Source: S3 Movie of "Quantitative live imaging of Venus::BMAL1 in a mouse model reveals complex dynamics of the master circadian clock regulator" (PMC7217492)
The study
The authors made a knock-in mouse in which the endogenous clock transcription factor BMAL1 carries a yellow fluorescent Venus tag at its N-terminus (Venus::BMAL1). They image the tagged protein live in tissue explants and cells, including the suprachiasmatic nucleus (SCN), the brain's central circadian pacemaker.

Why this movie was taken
It is part of the basic description of the protein in living SCN tissue. It shows one organotypic SCN slice, untreated as far as stated; the text describes these slices as Bmal1 Venus/Venus (homozygous). There is a single panel. The one signal, shown in green, is Venus::BMAL1 fluorescence; brighter means more signal. The methods give confocal imaging with a 10x objective at 37°C, 2 frames per hour, for 6 days or for 60-70 h. The file has 133 frames, which would be about 66 h at that rate, but the movie's own interval and length are not stated. No clock, circadian time or scale bar is visible in the frames supplied.

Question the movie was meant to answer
Where is Venus::BMAL1 signal found in the living SCN slice, and does its level change over time, and if so how, in the whole slice and in individual cells?

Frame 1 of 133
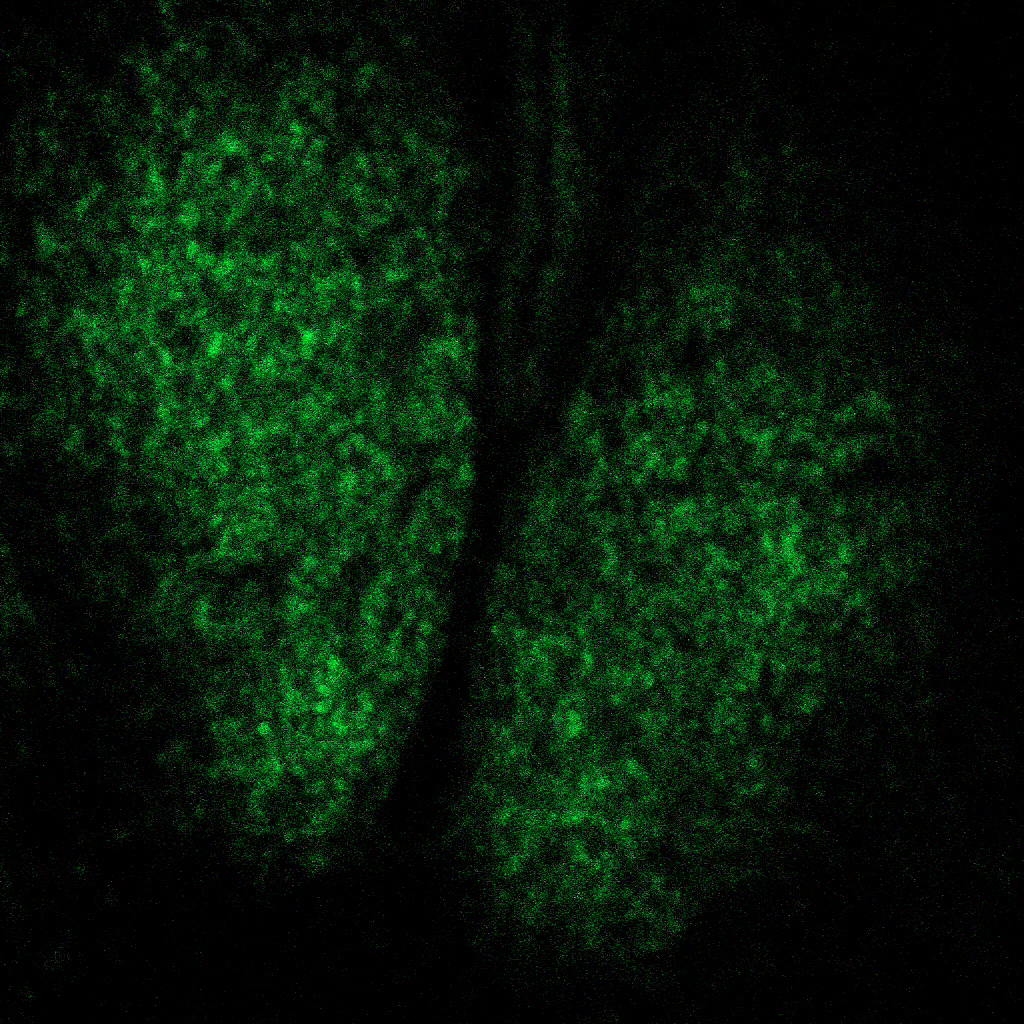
The suprachiasmatic nuclei (SCN) are a pair of densely packed neuronal clusters flanking the third ventricle above the optic chiasm. Their cells each run a molecular clock, and intercellular signalling keeps these clocks together, so a slice can keep time in culture. From other work, BMAL1 pairs with CLOCK on E-boxes in the nucleus to drive Per and Cry, whose proteins then inhibit the pair; REV-ERB and ROR proteins repress and activate Bmal1 in a second loop. Bmal1 transcription is therefore rhythmic, but a stable protein could smooth that rhythm. Because Venus is fused to endogenous BMAL1, this movie tests how far the protein itself cycles, in the tissue and in single cells.

At the start, both nuclei already contain BMAL1, with many small bright spots packed through each lobe, probably cell nuclei, although this resolution cannot prove it. Expression is uneven between neighbouring cells, and the surrounding hypothalamus is much dimmer, perhaps because its cells are sparser or express less. The cleft between the lobes is dark, as expected of the ventricle, with faint strands dorsally that may be its ependymal lining. One lobe is somewhat brighter, which could reflect slice depth. A single frame cannot reveal circadian phase.

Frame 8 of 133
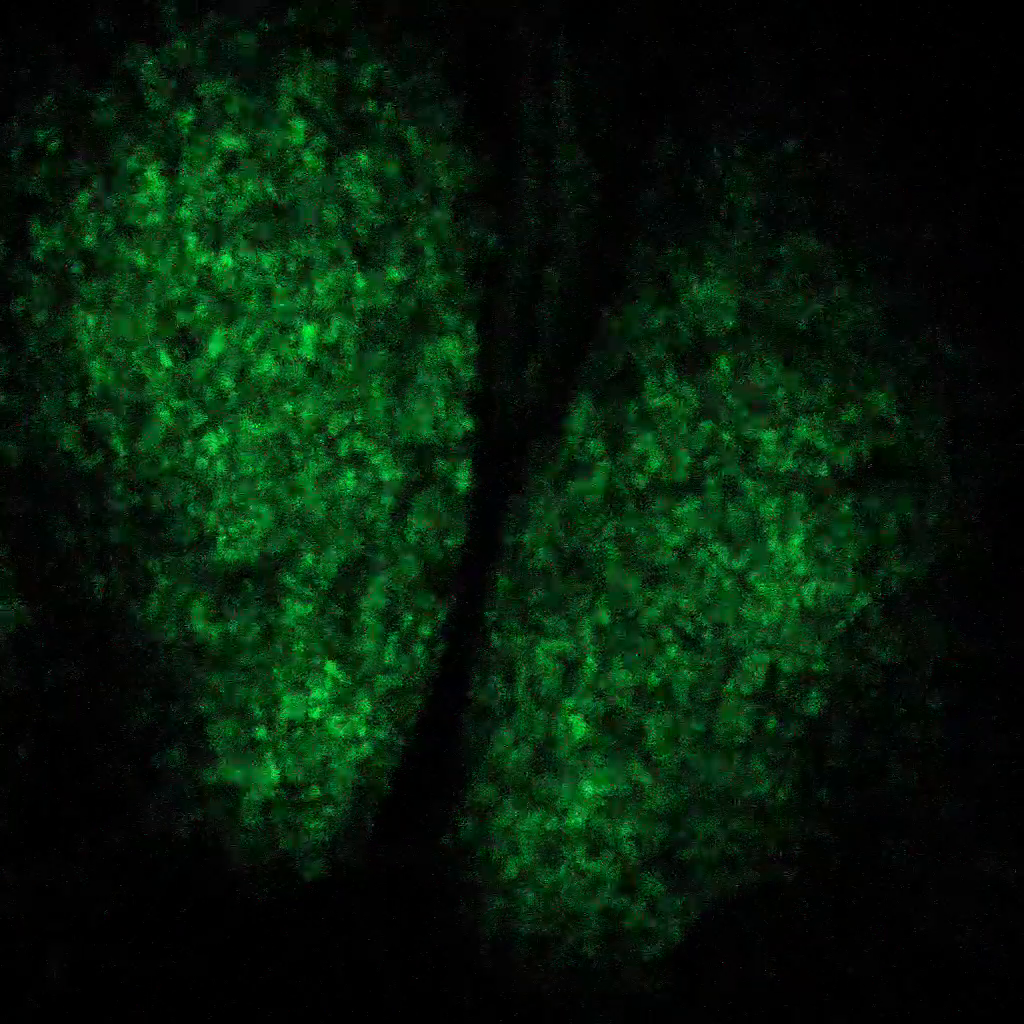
BMAL1 is probably rising in both SCN lobes: over about 3.5 h, if frames were taken every half hour, each lobe gains roughly 15%, at an even pace through the interval. This would mean that synthesis of the protein exceeds its loss, as might happen after REV-ERB repression of Bmal1 eases, though neither process is visible here. Bleaching would push the signal the other way, but slight settling of the slice or a small focus change could add to the gain. The current frame is also smoothed by compression, so the look of single cells should not be trusted yet.

The pattern itself holds. The same brightest spots persist beside the same dim gaps, so the cells keep their relative BMAL1 levels over these hours. The unevenness therefore reflects lasting differences between cells or their depths rather than noise. No cell visibly switches on or off, and no wave crosses either lobe; whether the rise is circadian needs a later fall and return.

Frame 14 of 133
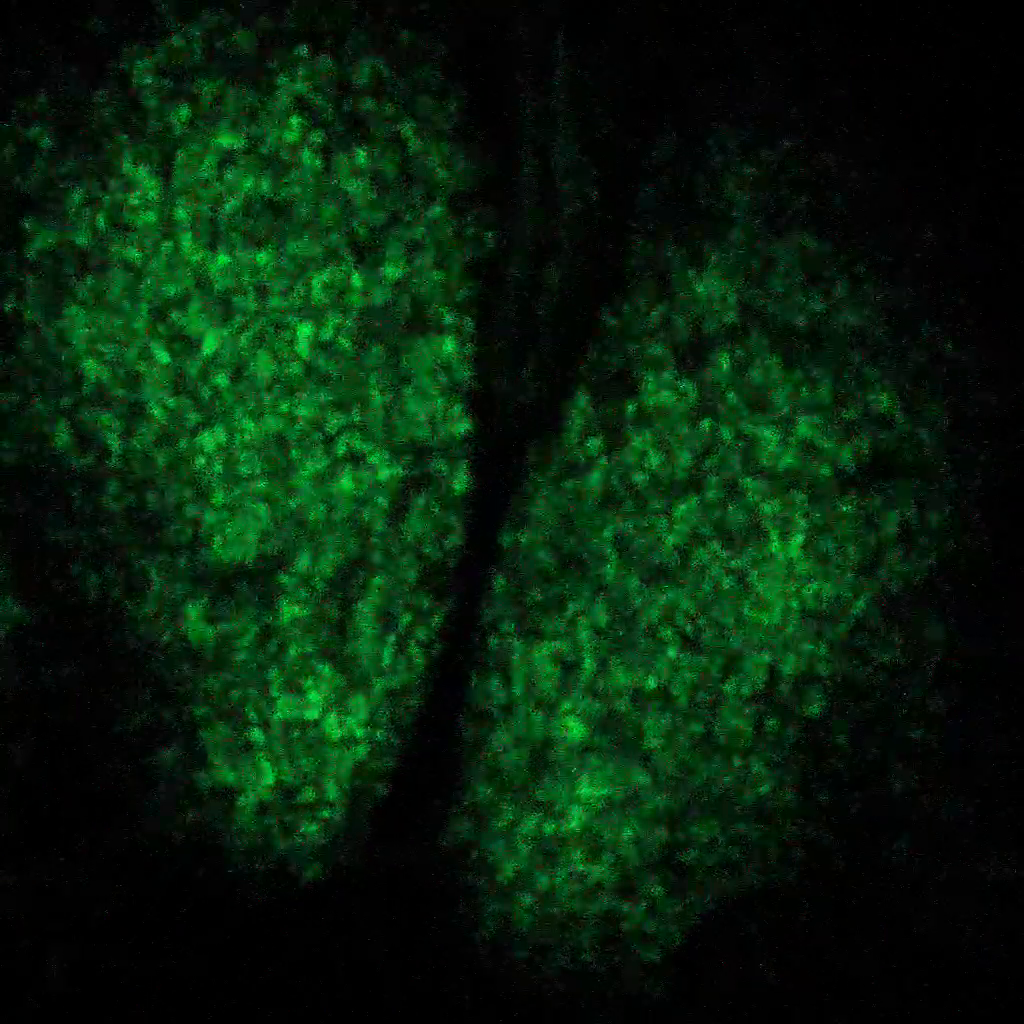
BMAL1 continues its steady climb in both lobes, now about 6.5 h from the start if frames are half-hourly. Each lobe gains roughly another 15% over these 3 h, and the two rise together, so there is no sign that one lags. The dimmer cells gain proportionally more than the brightest ones, which also brighten. No step or travelling wave appears.

A smooth drift shared by both lobes suits a protein pool that is already large and long-lived, so a change in Bmal1 transcription would shift it only gradually; that is a guess, since neither synthesis nor decay is measured here. The same bright cells, including the pair near the middle of the brighter lobe, stay recognisable, so a large focus change is unlikely, although slight tissue settling could still add to the rise. With no peak yet, this remains a trend rather than evidence of a rhythm.

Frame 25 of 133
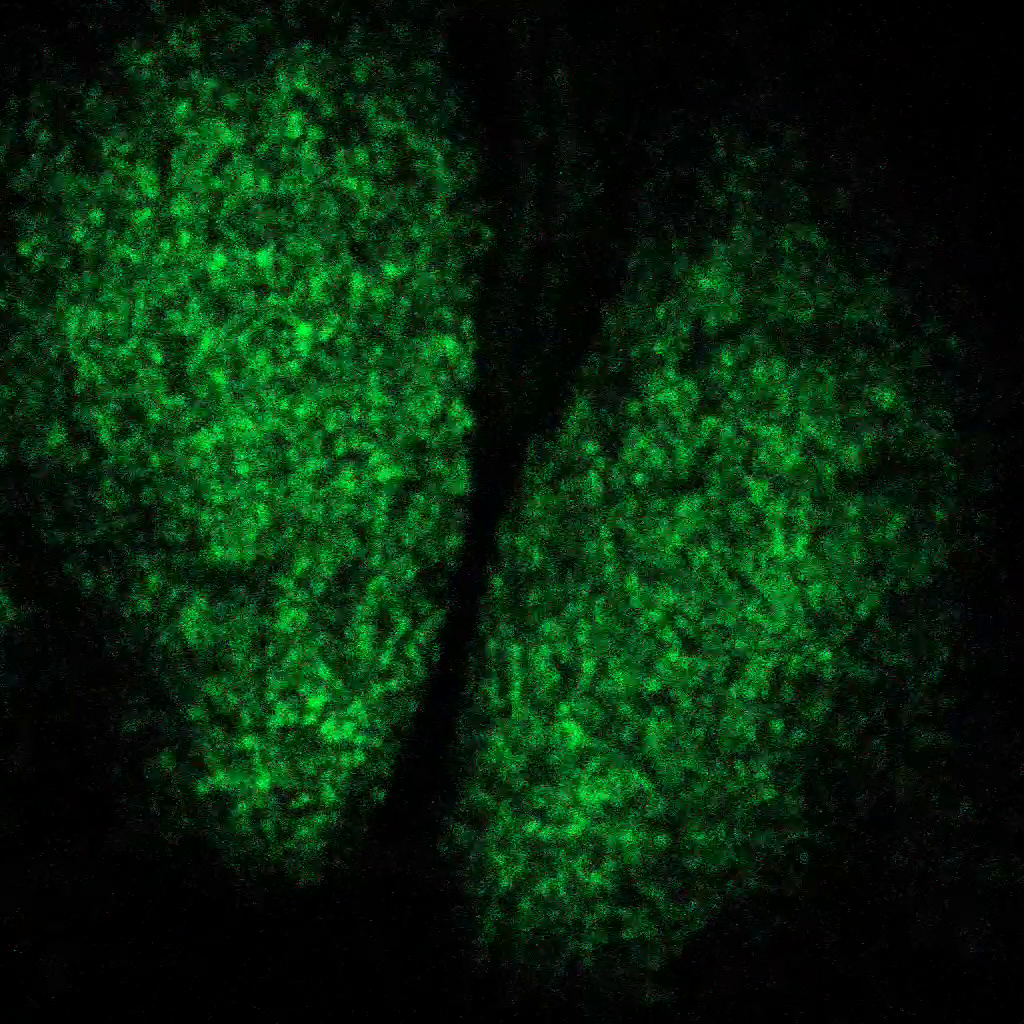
BMAL1 is still rising, more slowly than before, at roughly 12 h from the start if frames are half-hourly. Over these 5.5 h the brighter lobe gains a little over 10% and the other lobe about 15%: both climb to about frame 19, pause for some 2 h, then brighten again toward the end. Synthesis of the protein would therefore still exceed its loss, although the pause suggests the two are approaching balance. No crest has been reached yet.

About half a circadian day has now passed without BMAL1 emptying from the tissue or from any cell I can follow. The pair near the middle of the brighter lobe persists, as do many of its neighbours. Any cycle therefore probably rides on a high baseline. The sharper contrast between spots and gaps accompanies reduced compression smoothing, so it is not evidence of BMAL1 moving into nuclei.

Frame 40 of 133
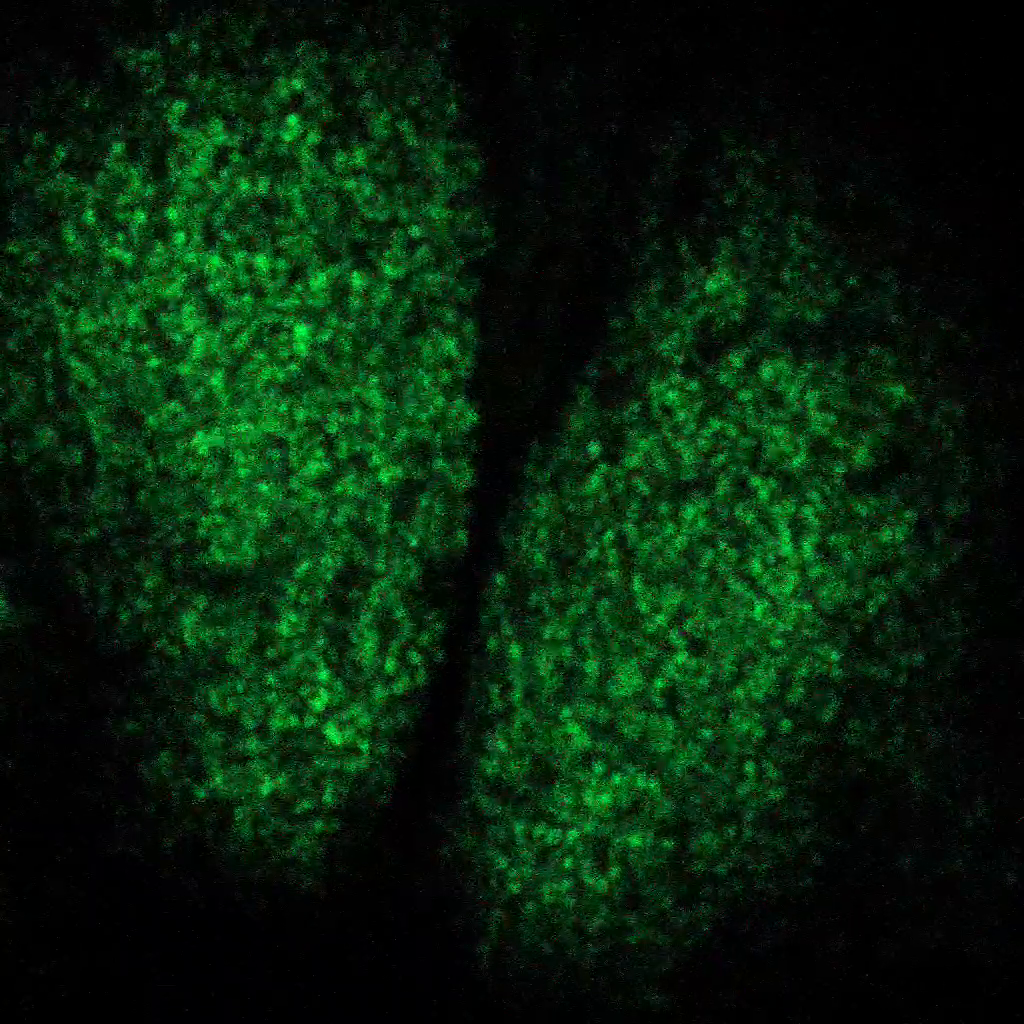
BMAL1 reaches its first crest about 13 h from the start, if frames are half-hourly, and then declines in both lobes; by about 19.5 h each is some 11-12% below that crest. The fall begins soon after the crest and runs through most of this 7.5 h interval. A brief dip and rebound near frames 33-35 strikes both lobes at the same moment, so it is probably an imaging change. The loss is largest toward the ventral tips of both lobes and smallest in the other lobe's upper middle. Loss of the protein would now exceed its synthesis, perhaps because renewed REV-ERB repression has cut Bmal1 transcription; neither is measured here.

Cells along the ventricle probably crest first and those at the lateral margins some 2-4 h later, in both lobes. Other work also finds BMAL1 leading at the dorsal lip and lagging ventrolaterally (PMC12218236), although the slow outward spread of the lobes could delay the apparent lateral crest. The fall is partial: the pair near the middle of the brighter lobe stays bright. Bleaching or a focus change could also dim the tissue, so a later recovery is needed to call this a rhythm.

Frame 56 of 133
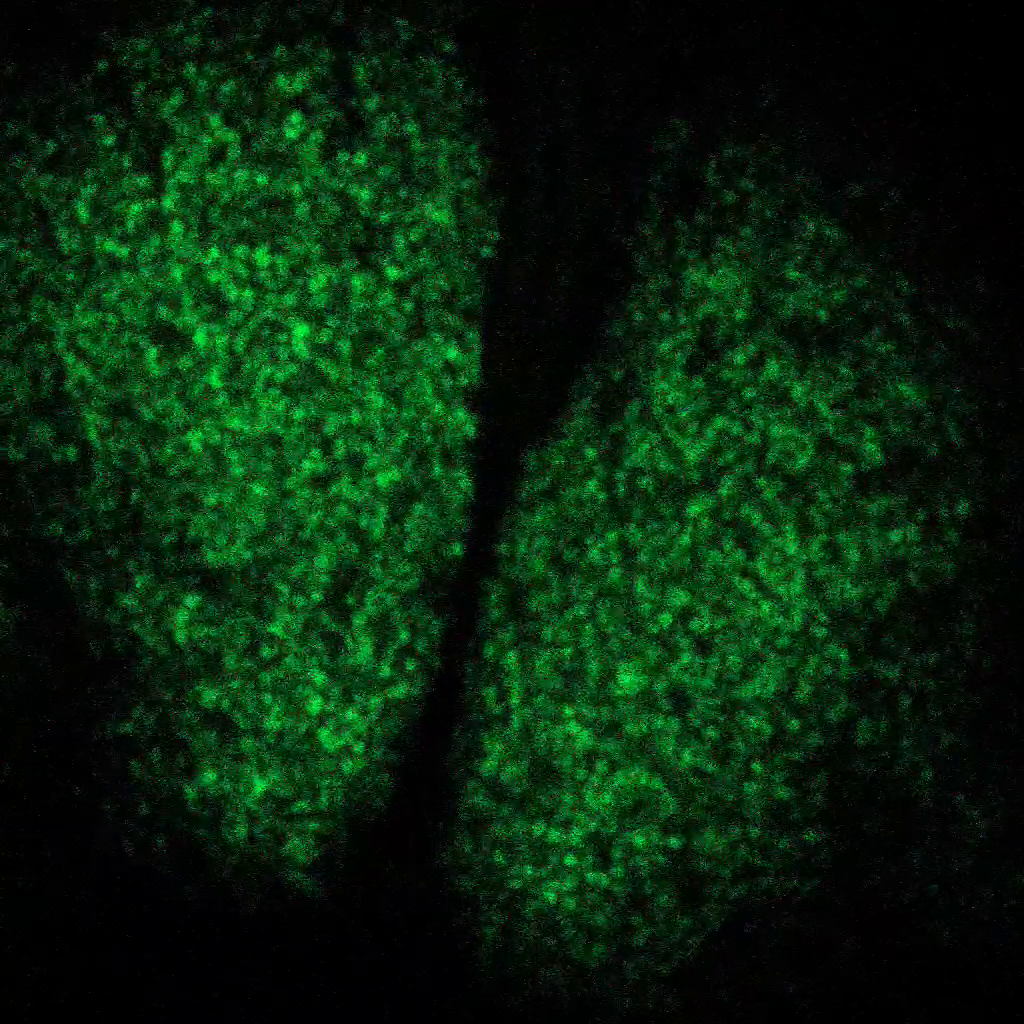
BMAL1 passes its first trough near frame 46 and then recovers, now about 27.5 h from the start if frames are half-hourly. The trough, at about 22.5 h, lies only some 16-17% below the crest. The brighter lobe has since regained about 12% and the other about 8%, gradually and from the first half of the interval onward. The gain is strongest in the ventral parts of both lobes and weakest in the other lobe's upper middle. Synthesis would again exceed loss, perhaps as REV-ERB repression eases, and recovery argues against bleaching as the only cause of the dip.

The turn comes roughly a day into the movie, as a circadian cycle would predict, yet the trough is still clearly brighter than frame 1, so part of the first climb may have been the slice settling. Formerly dark gaps in both lobes also fill in as their outlines shift slightly, so flattening or focus may still contribute. The pair near the middle of the brighter lobe persists throughout, so even at the trough these cells keep abundant BMAL1.

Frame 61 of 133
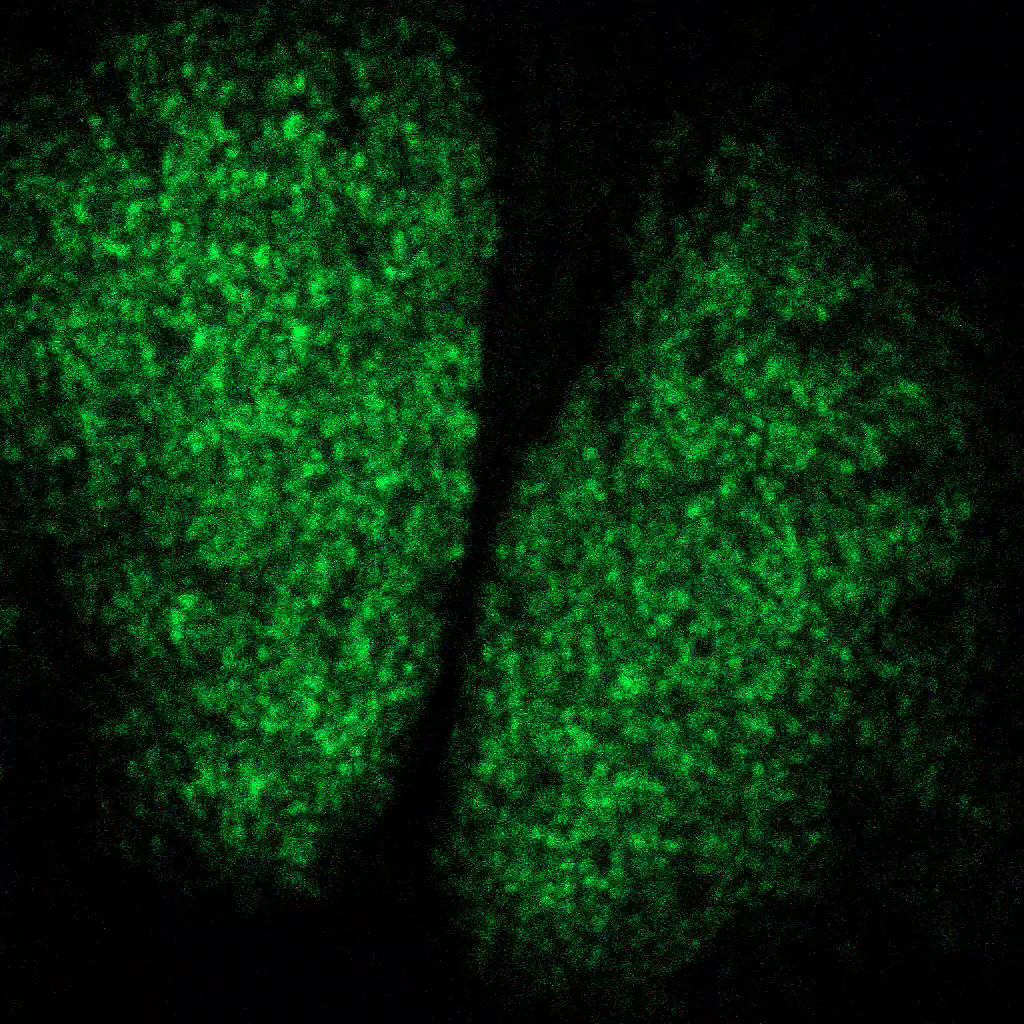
BMAL1 climbs faster, now about 30 h from the start if frames are half-hourly. Over these 2.5 h both lobes gain about 11-12% together, in every part of the tissue, and the brighter lobe already passes the level of its first crest. Part of the last step may come from a compression refresh. The tissue was also rising at about 6.5 h, so the signal is moving the same way roughly one circadian day later. That supports a shared daily rhythm in protein level, though a full second crest and fall are still needed.

The pair near the middle of the brighter lobe and many neighbours keep their places and relative brightness, so the recovery looks like cells topping up an existing pool rather than new cells switching BMAL1 on. It also makes a large focus shift unlikely over this interval. The grainier look and darker gaps now come from reduced compression smoothing, and do not show BMAL1 concentrating in nuclei.

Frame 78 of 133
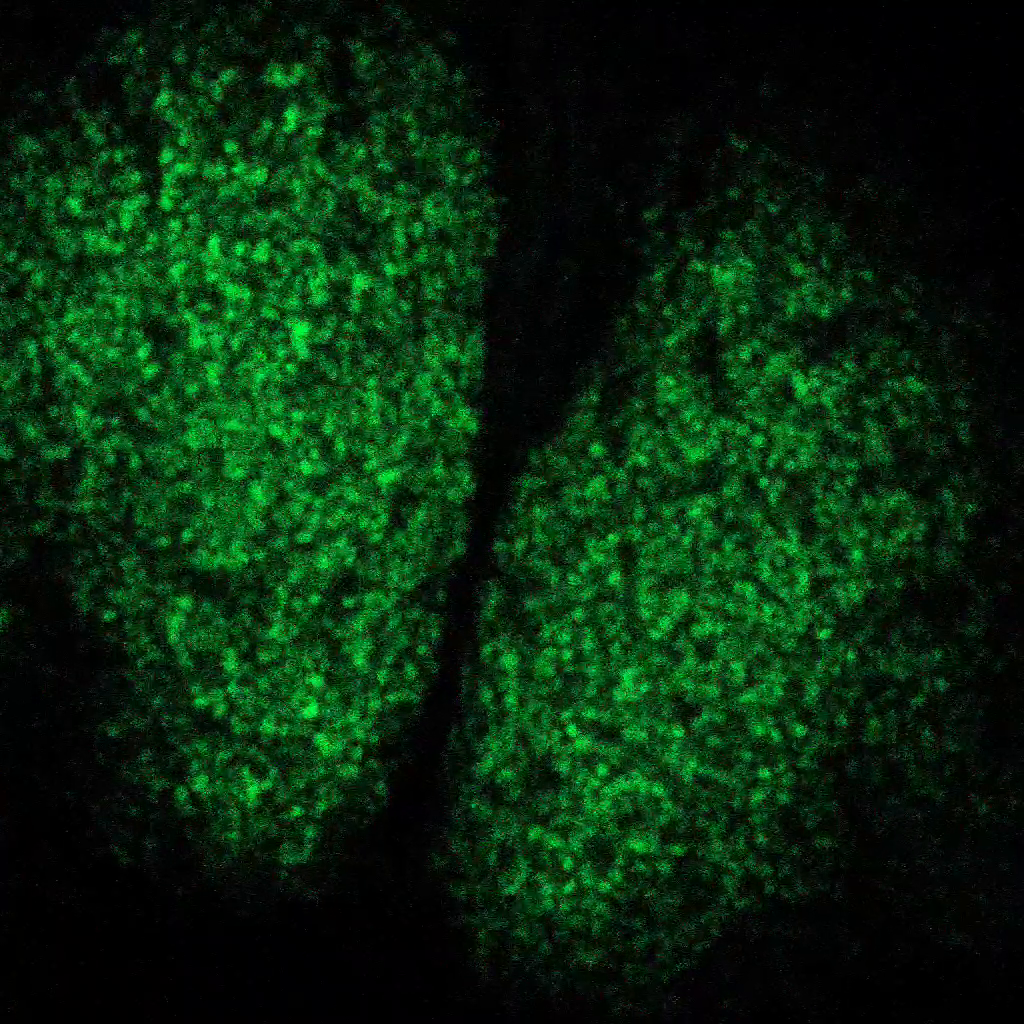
BMAL1 reaches its second crest near frame 69, about 34 h from the start if frames are half-hourly, and has started to fall by 38.5 h. Both lobes gain only a further 4-6% to that crest, hold most of it to about frame 76, and then lose signal, ending about 8% below it. Synthesis and loss of the protein therefore come into balance and then tip toward loss. The crest follows the first by about 21 h, within the uncertainty of such broad peaks around a daily cycle, and is some 8% higher.

As at the first crest, cells beside the ventricle probably peak about 2-3 h before those at the lateral margins, in both lobes. The brightest cells, including the pair near the middle of the brighter lobe, stay in place. Late in the interval, gaps and outer margins darken and the brighter cells also lose a little, so this is at least partly a real early fall rather than BMAL1 moving into nuclei, although a slight focus change may sharpen the spots.

